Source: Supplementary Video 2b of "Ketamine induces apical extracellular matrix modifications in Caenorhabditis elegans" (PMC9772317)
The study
The author grows C. elegans from synchronised L1 larvae on bacteria-seeded agar plates containing 2.5 mM ketamine, or M9 buffer as vehicle, at 25 °C, and examines development, the vulva, neuron migration and the cuticle, including the movement of mutants with cuticle defects.

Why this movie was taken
It is the ketamine half of a pair; the other video shows the same mutant on vehicle. The worms are rol-9(sc148), a right-handed "roller" mutant. Untreated rollers have a helically twisted body and rotate around their long axis as they move, whereas wild-type worms crawl in sinusoidal waves. Single-panel, low-magnification transmitted-light view of many worms on a plate; no fluorescent marker. Worm stage, frame interval, duration and scale are not given.

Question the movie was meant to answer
How do rol-9 mutant worms move when grown on ketamine?

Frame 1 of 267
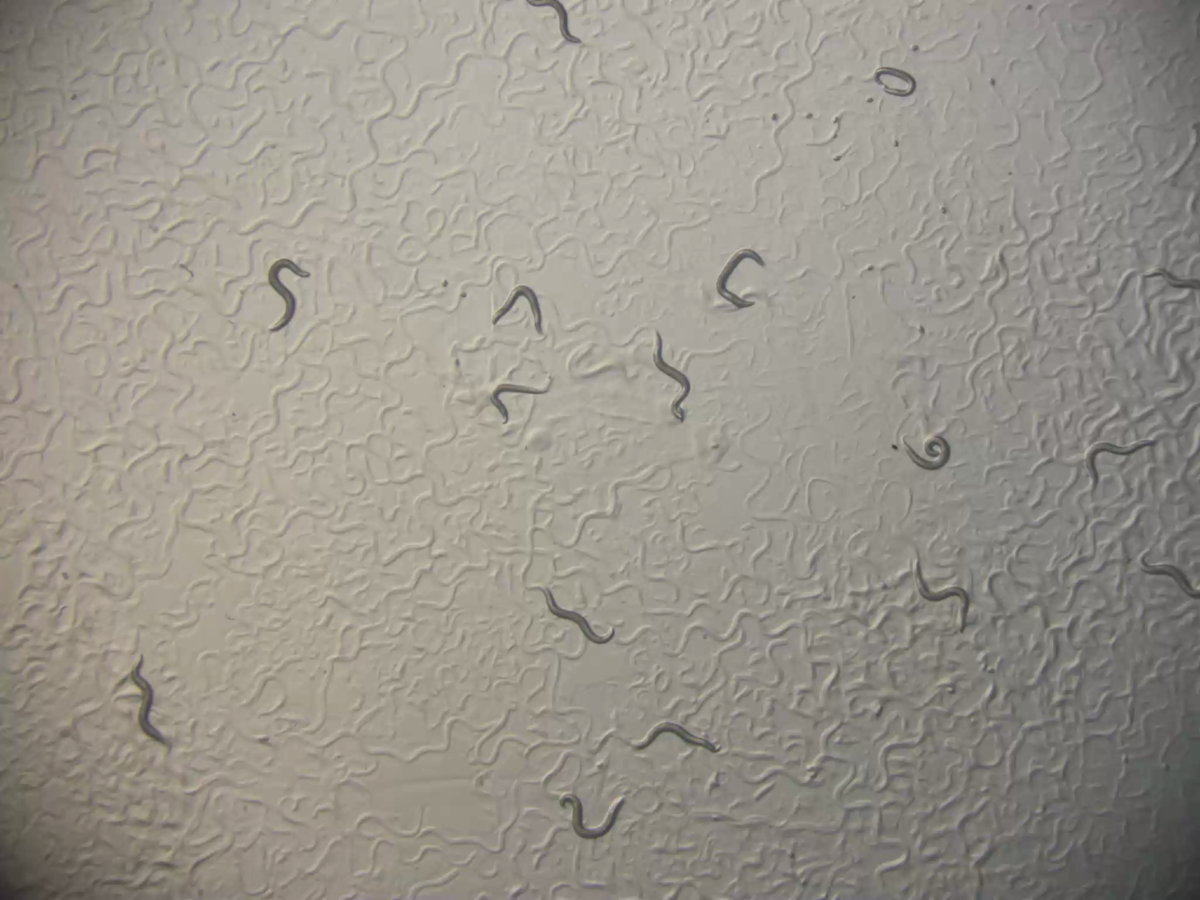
Each worm is a muscle-driven tube inside a collagen-rich cuticle, the apical extracellular matrix secreted by the underlying epidermis. Four strips of body-wall muscle are anchored through that epidermis to the cuticle. In wild-type worms lying on their side, motor neurons alternate dorsal and ventral contraction, so bends travel along the body and push the animal over the agar. In rollers, a helically twisted body turns the same contractions into rotation about the long axis, often with circling. Here the twist comes from rol-9(sc148), a small deletion in mlt-11, a predicted protease inhibitor needed to pattern the cuticle, rather than in a collagen gene (PMC8733821, PMC13181417). Ketamine, which blocks NMDA receptors in mammals, could act on the cuticle, on neuromuscular control, or on both.

The worms now hold varied postures: several carry shallow S-shaped waves like those of ordinary crawling, others are bent into a C or sharp V, one is closed into a ring and one is coiled in a spiral. The bacterial lawn keeps a record of earlier travel, with many long, meandering, wavy tracks and only scattered loops. The companion movie, presumably the vehicle plate, has a lawn scored with closed rings and mostly C-shaped worms. That contrast hints that rolling is weakened here, although a still image cannot show rotation.

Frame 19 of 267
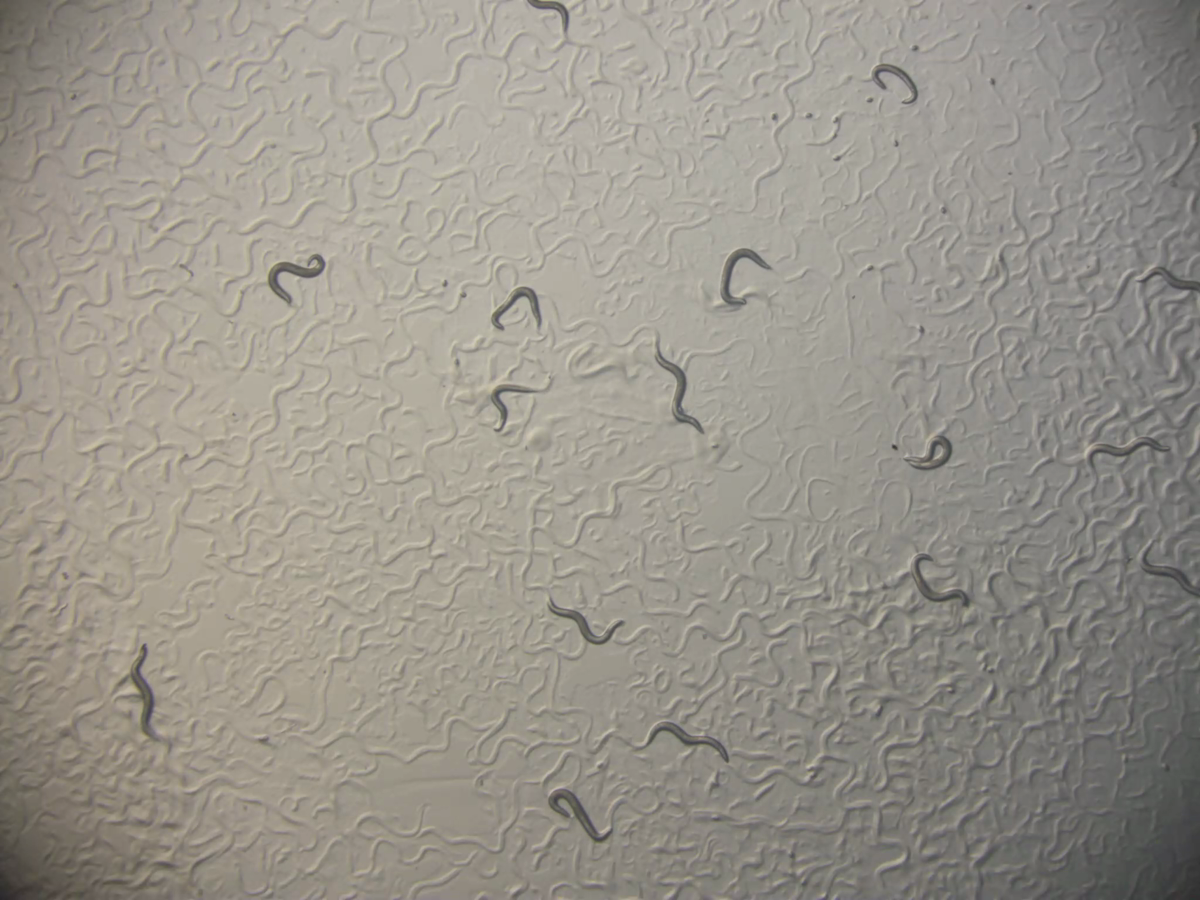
Neuromuscular drive is intact enough in most of these worms for bends to travel along the body and produce thrust. Several slide along their own curved path, the rear drawn through the bends the leading end has made. The S-shaped worm advances by roughly a third of its length this way, as expected when each body region's motor neurons follow the bend ahead of them (shown in wild-type worms).

The extreme postures are transient: the ring opens into a C and the spiral begins to unwind. Elsewhere, the S-shaped worm's leading end curls tightly, and the lowest worm folds into a near hairpin. Such deep bends could be ordinary turns, or the twisted cuticle biasing the bend to one side. The two bent worms near the centre barely travel, changing shape mainly at one end, so they may be pausing or probing.

No full rotation is discernible, but at this magnification a body could roll unnoticed, so weakened rolling remains only a possibility.

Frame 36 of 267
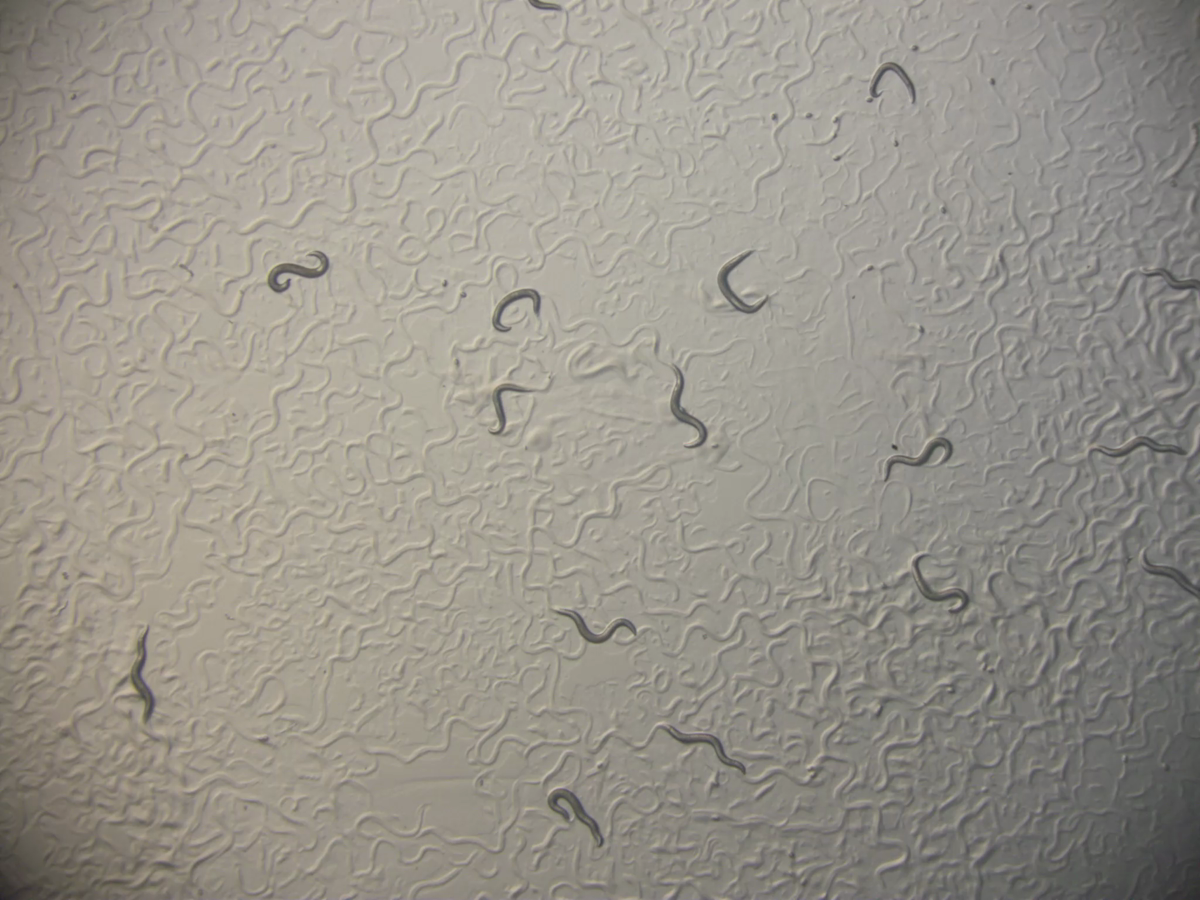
Twisted-body steering may be showing in some worms, while others still produce alternating waves. Three C- or V-shaped worms (near the upper edge, above centre, and the upper of the central bent pair) shift along their own arcs while staying bent to one side. All three turn counterclockwise in this view, the sense in which most worms circle in the companion movie of presumably vehicle-treated rol-9 worms. A shared turning sense fits a helical cuticle and muscle array biasing contraction, though axial rotation remains unresolved.

By contrast, the S-shaped worms at centre and below it keep advancing along sinuous paths, the first starting a deep bend at its leading end. The spiral opens into an S as one end extends outward, so its coil was a turn rather than paralysis. The worm with the tightly curled end loosens that curl while its opposite end hooks inward, probably a brief reversal. The lower central worm barely changes. Mixed gaits therefore suggest that any suppression of rolling is partial.

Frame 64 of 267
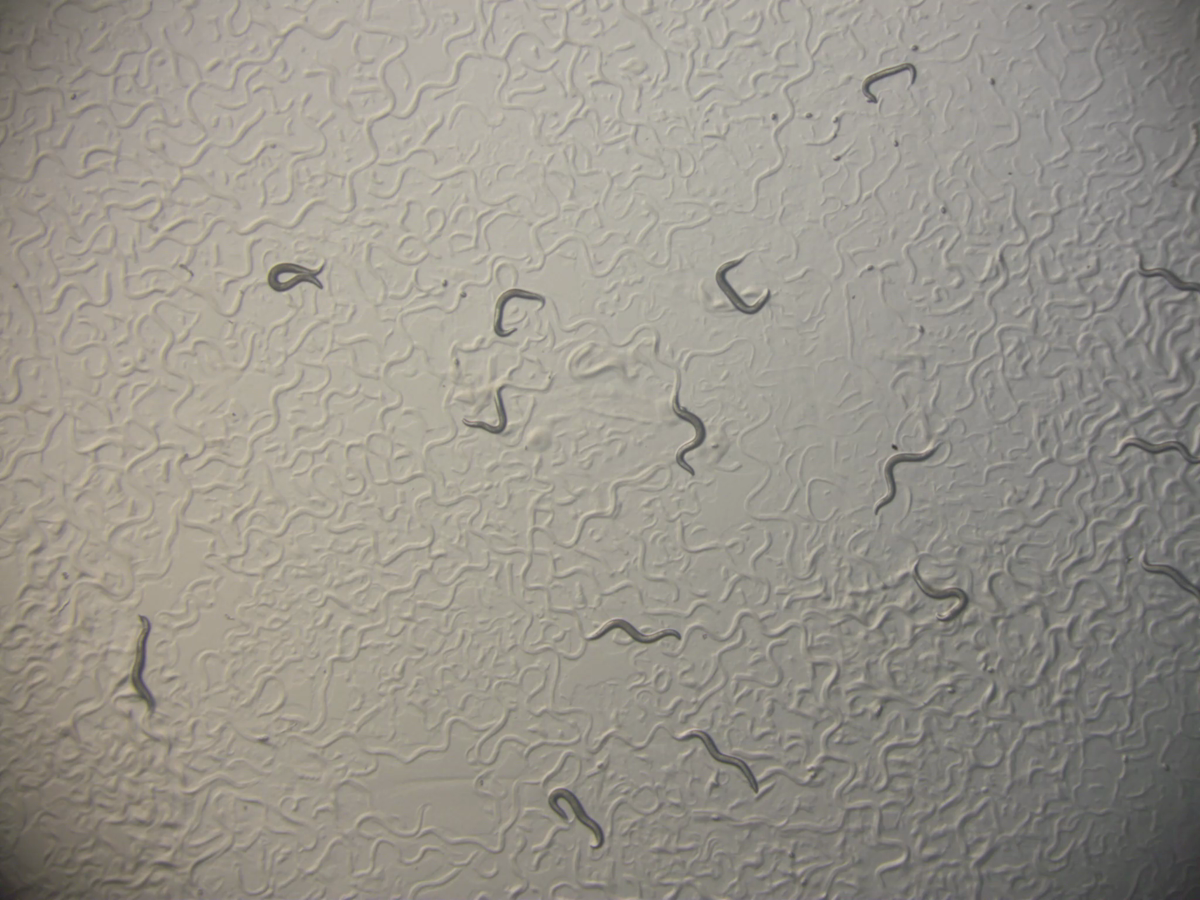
Most of these ketamine-grown rollers still sustain a travelling wave of alternating bends, so dorsal and ventral muscle continue to contract in turn. The sinuous worm below centre slides about half a body length forward while its crest stays almost fixed against the agar: each segment passes through the same bend, giving thrust with little slip. The central worm's deep leading bend becomes the next part of its wave rather than a circle, and the former spiral keeps travelling as an S.

The three one-sided worms continue slowly counterclockwise, still consistent with twisted-body steering. The lower central worm, earlier read as pausing, now advances and bends its leading end the opposite way, so that bias is not universal.

The twice-curled worm folds into a loop, one end sliding alongside the body, probably an omega-like turn, which often follows reversal in wild type. The lowest worm holds its hairpin, perhaps paused. Axial rotation remains unresolved.

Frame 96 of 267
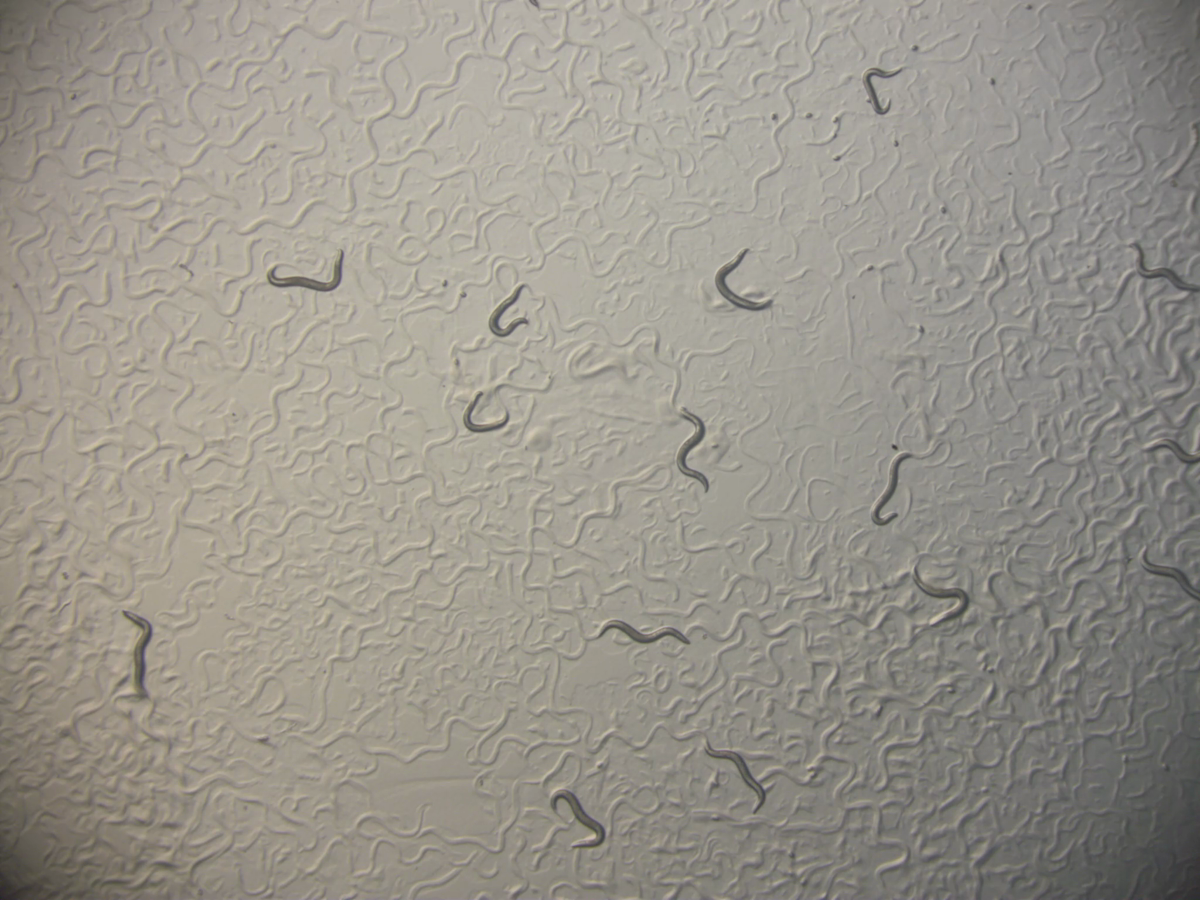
The looped worm completes its omega-like turn: one end slides past the rest of the body, pulls the crossing open and then bends sharply to one side. The motor circuit and body-wall muscle can therefore produce a very deep bend and release it.

Evidence for a common steering bias weakens. The upper bent worm of the central pair and the worm near the upper edge continue counterclockwise, while the lower central worm sweeps clockwise through a C-shaped arc. A fixed helical cuticle should favour one circling sense during forward crawling, so the clockwise worm may be backing up or using ordinary flexible turning; head and tail cannot be told apart.

The central worm and former spiral still advance with their bodies following the leading end, but the sinuous worm below centre has slowed. The lowest worm loosens its hairpin and hooks its other end, so its earlier stillness was a pause, not paralysis. Axial rotation remains unresolved.

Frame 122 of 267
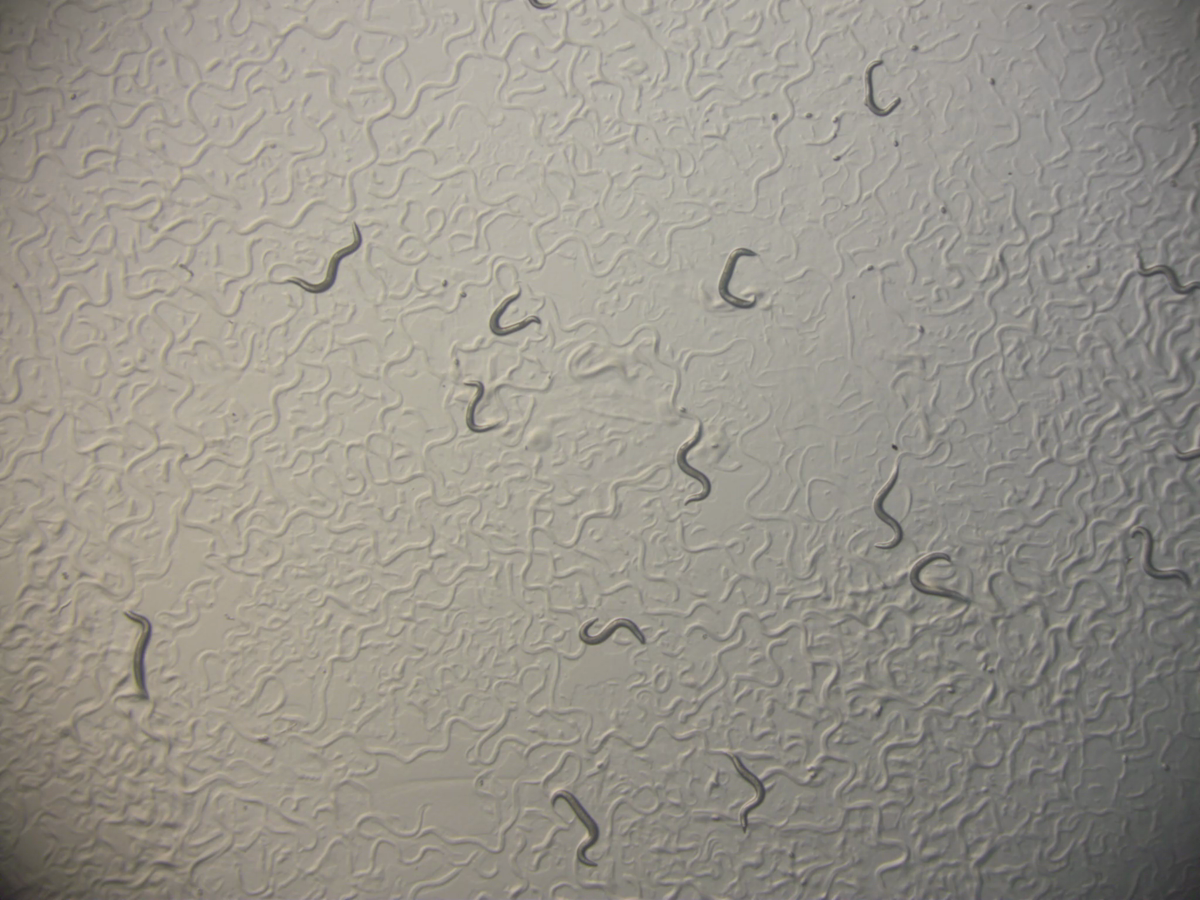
Bend direction now switches within individual worms, so their muscles are not locked to one side by the cuticle's twist. The former spiral, hooked at its leading end, pushes that end one way, then turns it back the other way as the old bend straightens toward its rear. The lower central worm does the same on a smaller scale, its clockwise C becoming an S. The worm on the left opens its hooked posture into an S and advances, consistent with alternating dorsal and ventral contraction.

Travel direction switches as well. The sinuous worm below centre stops and slides back nearly half a body length, now led by its former rear end, which curls deeply clockwise. A hooked worm below the former spiral also slides back, by about 0.4 body length, straightening its hook and curling the opposite end. Such changeovers are what the forward and backward command circuits produce in wild type, so one direction in each worm was probably backing up.

The upper central worm and the one near the upper edge still slide counterclockwise along their arcs, while the worm above centre backs slightly along its own. The far-left worm barely moves, probably pausing. Planar-looking waves thus coexist with persistent arcs, but alternating bends do not exclude slow rotation.

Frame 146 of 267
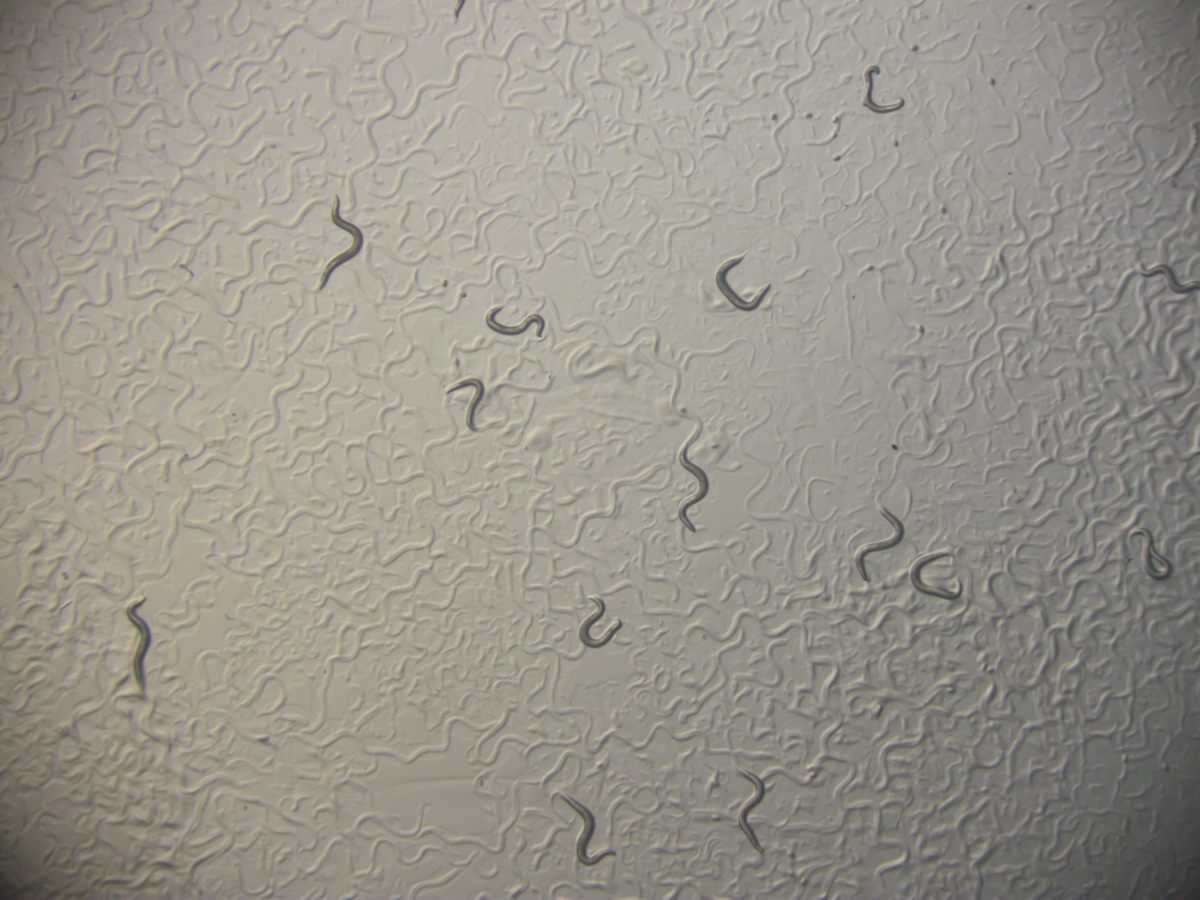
These worms can end a long one-sided arc by adding an opposite bend. The upper worm of the central pair, counterclockwise until now, draws its rear through the old curve while its leading end hooks the other way, making an S. The cuticle's twist therefore does not fix its turning side, although a slow roll that swapped sides relative to the agar could look the same.

The worm below centre, still led by its former rear, likewise follows its deep clockwise curl with a counterclockwise bend. The central worm extends its alternating wave and advances about a quarter of its length, so thrust remains effective. The C-shaped worm above centre moves counterclockwise again, but the one near the upper edge stalls and its trailing end begins to hook inward, perhaps preparing to reverse.

Near the right edge, a worm folds from an L into an almost closed loop, probably an omega-like turn. The far-left worm bends one end again while the other hardly moves, supporting the idea that it had paused. Axial rotation remains unresolved.

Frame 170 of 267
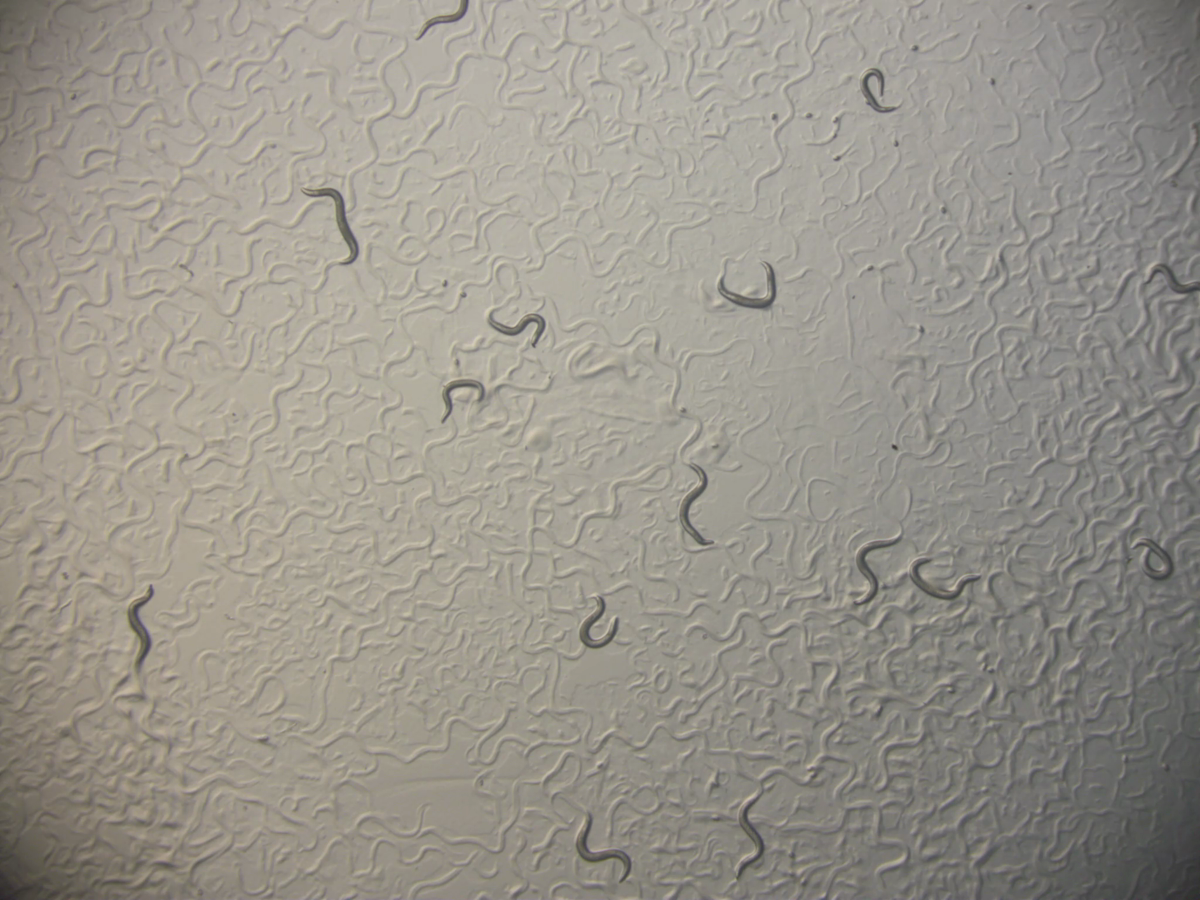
Most of these worms are converting alternating bends into steady travel. The far-left worm ends its apparent pause and moves off with shallow waves. The central worm and the two lowest worms each advance by roughly a quarter to a third of a body length, their rears following the path of the front, and another glides in across the upper edge. The worm below centre barely moves, so activity differs between individuals.

Turning side stays flexible. The upper central worm deepens its new bend, and the C-shaped worm right of centre leaves its curl by adding an opposite one. The lower central worm, clockwise earlier, now slides counterclockwise around an arch, which argues against a fixed circling sense.

The worm above centre still follows its counterclockwise arc, but the one near the upper edge curls its opposite end clockwise into a loop, probably a reversal. The worm near the right edge stays looped as the loop rounds out, which could be a slow omega-like turn or tight roller-like circling. Axial rotation remains unresolved.

